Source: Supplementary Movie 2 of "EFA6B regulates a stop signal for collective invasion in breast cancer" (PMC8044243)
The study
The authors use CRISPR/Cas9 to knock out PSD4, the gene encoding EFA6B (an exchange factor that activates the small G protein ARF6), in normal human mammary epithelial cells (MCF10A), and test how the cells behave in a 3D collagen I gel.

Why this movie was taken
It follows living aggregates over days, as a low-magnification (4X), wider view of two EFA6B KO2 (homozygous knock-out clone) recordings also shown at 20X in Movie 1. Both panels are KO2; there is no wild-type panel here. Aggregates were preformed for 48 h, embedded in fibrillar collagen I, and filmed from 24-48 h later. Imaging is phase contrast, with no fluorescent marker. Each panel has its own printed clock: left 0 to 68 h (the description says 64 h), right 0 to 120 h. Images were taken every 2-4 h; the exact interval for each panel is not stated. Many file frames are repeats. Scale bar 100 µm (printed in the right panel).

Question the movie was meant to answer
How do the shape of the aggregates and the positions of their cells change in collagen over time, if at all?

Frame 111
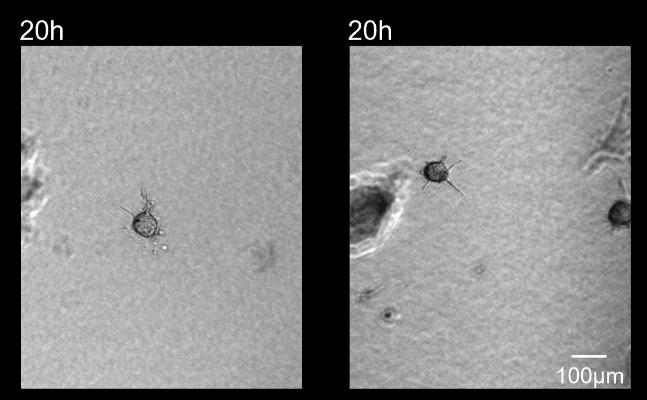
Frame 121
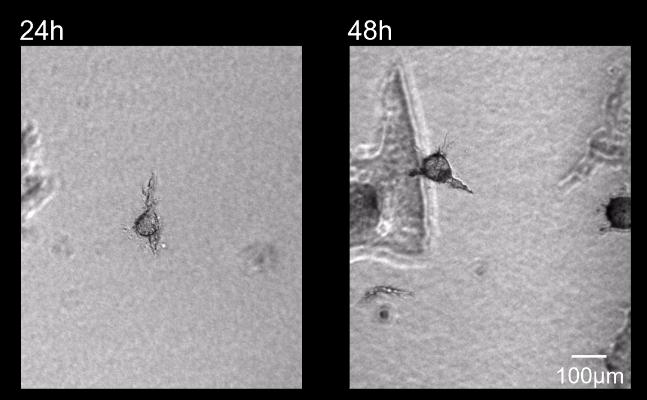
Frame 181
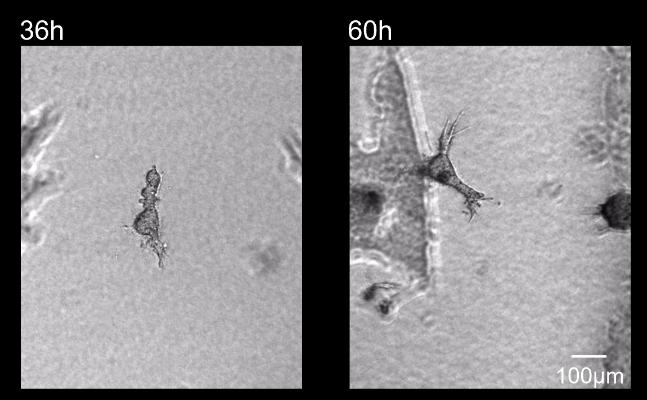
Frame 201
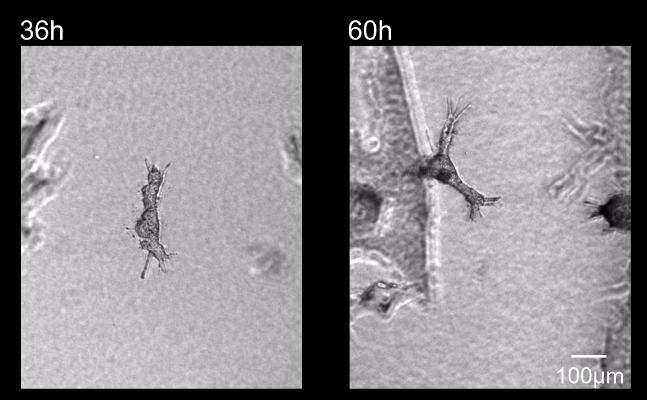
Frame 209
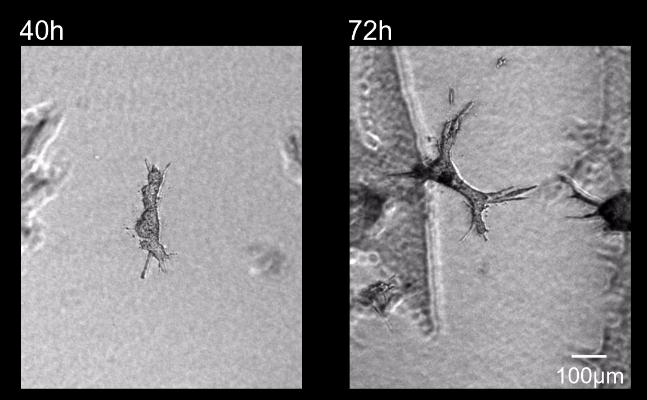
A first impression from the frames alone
Short-lived spikes at 20-22 h point along the two axes later taken by the lasting strands. Seen: at 20 h two long thin processes leave the compact body, one about 60 degrees up toward the upper gel and one about 40-50 degrees down toward the far-side cluster. The two strands that persist at 48-60 h leave at nearly the same angles, although most of the early spokes have gone. The lobe that popped out and was reabsorbed at 0-16 h also lay in the downward sector. Inference: early probing may leave a mark, such as a locally weakened basement membrane, aligned collagen or a primed leader cell, so that a later strand reuses the site. Several spikes existed at 22 h and 22-48 h was not filmed, so chance is a real alternative.

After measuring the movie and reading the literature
One early spike matches a later invasion strand
In one knock-out cell clump, one of two early thin spikes points where a cell strand later grows while the other is nearly 30 degrees off at its base, and counting spikes in this and three other knock-out clumps gives matches no better than chance.

The test the claim most needs came out against it. If early spikes mark later strand sites, early and late angles should agree more often than chance. In three other knock-out aggregates, 8 of 11 late strands lay within 20 degrees of an early spike, but random rotation already gives about 6.4, and none of the three beats chance. The other needed test, seeing a spike withdraw and the site reused, cannot be run here: the record jumps from 22 to 48 h.

What is seen, in one aggregate, is half of the reported match. The two long spikes are real and appear at both magnifications. The lower spike, at -36 to -39 degrees at 22 h, and the lower strand, at -33 to -48 degrees, agree within about 10 degrees; drift is too small to create this. The upper strand leaves the body 24-30 degrees from its spike. With six spikes at 22 h, two random strands match as well about one time in five; with the two long spikes picked afterwards, about one in ten. The early lobe lies beside the strand axis, not on it. The lower spike was still there when the record broke off, so "short-lived" is not shown for it.

Whole-profile comparison is kinder in other aggregates. It finds persistence in KO2a, in the late window of KO55a and the early window of KO55b, but not in the aggregate in question at 20X. By eye, a main strand in two of three other knock-out aggregates is continuous with an early protrusion, while in KO2a a lower process faded before a strand formed in its sector. Controls are not above chance. Body rotation across the gap remains open: the estimator recovers injected turns but does not show the turning that the authors report for wild type.

The idea itself is not new. The authors' published reply to reviewers, about these movies, says that in most cases invading cells move out in the direction of protrusion remnants left earlier. The paper shows cleaved collagen around protrusions and filopodia aligned on collagen fibres, and proposes tracks. Protrusions preceding cell exit and collagen reshaped to steer branches are published elsewhere.

I read this as ordinary growth from a persisting protrusion for one strand, with chance a strong rival. Cause and mechanism are untested.

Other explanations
1. Chance match among many spikes: about 33%. For: p about 0.2 with all six 22 h spikes, 0.08-0.10 with two chosen afterwards; 20X profile r=0.00; 0 of 3 other KO aggregates above chance. Against: the lower match is close and the profile tests in other KO aggregates show some persistence.
2. A mark left after withdrawal (aligned collagen, remnants, basement-membrane weakness, primed cell): about 8%. For: authors describe remnants and tracks; cleaved collagen lies along KO protrusions; KO2a's lower process fades and a strand later forms there. Against: no withdrawal and regrowth seen here; no collagen, laminin or nuclear signal in the movie.
3. A fixed outside cue (tension or collagen lines to the neighbour, gel bias): about 7%. Against: the far cluster lies near -13 deg, by geometry from a check and the movie overview, not near -40. Not tested by imaging collagen.
4. Splice or drift artefact: about 2%. Drift under 2.6 px, same spikes at 20X.

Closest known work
Nearest: PMC8044243 (source, opened, with Peer Review File): same movies, authors say invading cells follow former protrusion remnants. Left as new: only the angles of one aggregate, which do not beat chance.
PMC10605924 (opened, passages): spheroids in collagen extend 30-100 um protrusions that extend, retract, pull collagen and precede cell exit; same sequence, different cells, no angle comparison in passages read.
PMC8394122 (opened, passages): MCF10A acini, microspikes as precursors of elongated protrusions through the basement membrane; same cell line, stiff substrate, not strand angles.
PMC8115695 (opened, passages): mammary organoid branches plastically align collagen, which directs outgrowth; a matrix memory, but for existing branches.
PMC3972096 (opened, passages): early protrusions and collagen reorientation come before duct shape; no spike-by-spike tracking in passages read.
PMC8257581 (opened, passages): cells follow their own long-lived footprints; single cells in 1D/2D.
PMC11161601 (search abstract only, not opened): collagen I and leader cells in collective invasion.

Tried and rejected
First 20X polar profile: its constant 120-145 deg peak up to 22 h is the printed clock; masked in a check. At 4X the left half after 48 h is crossed by an out-of-focus sheet, so only -120 to +120 deg was used, and the -99 deg peak there may be the sheet edge. Matching all four 48 h processes to all 22 h spikes (p about 0.07-0.13) was not relied on, since angles were hand-read. My first report said controls keep no site; that was too strong: WT 16-24 h gives r=0.30, rank 9 of 72, so controls are simply not above chance. It also leaned on visual turnover in KO55b, whose 0-8 h profile ranks 1 of 72. Spike picking in a check uses thresholds and a short ring outside the body, so it is crude and can include spikes that never left. The tracking of the dark patch is not proof of no rotation.

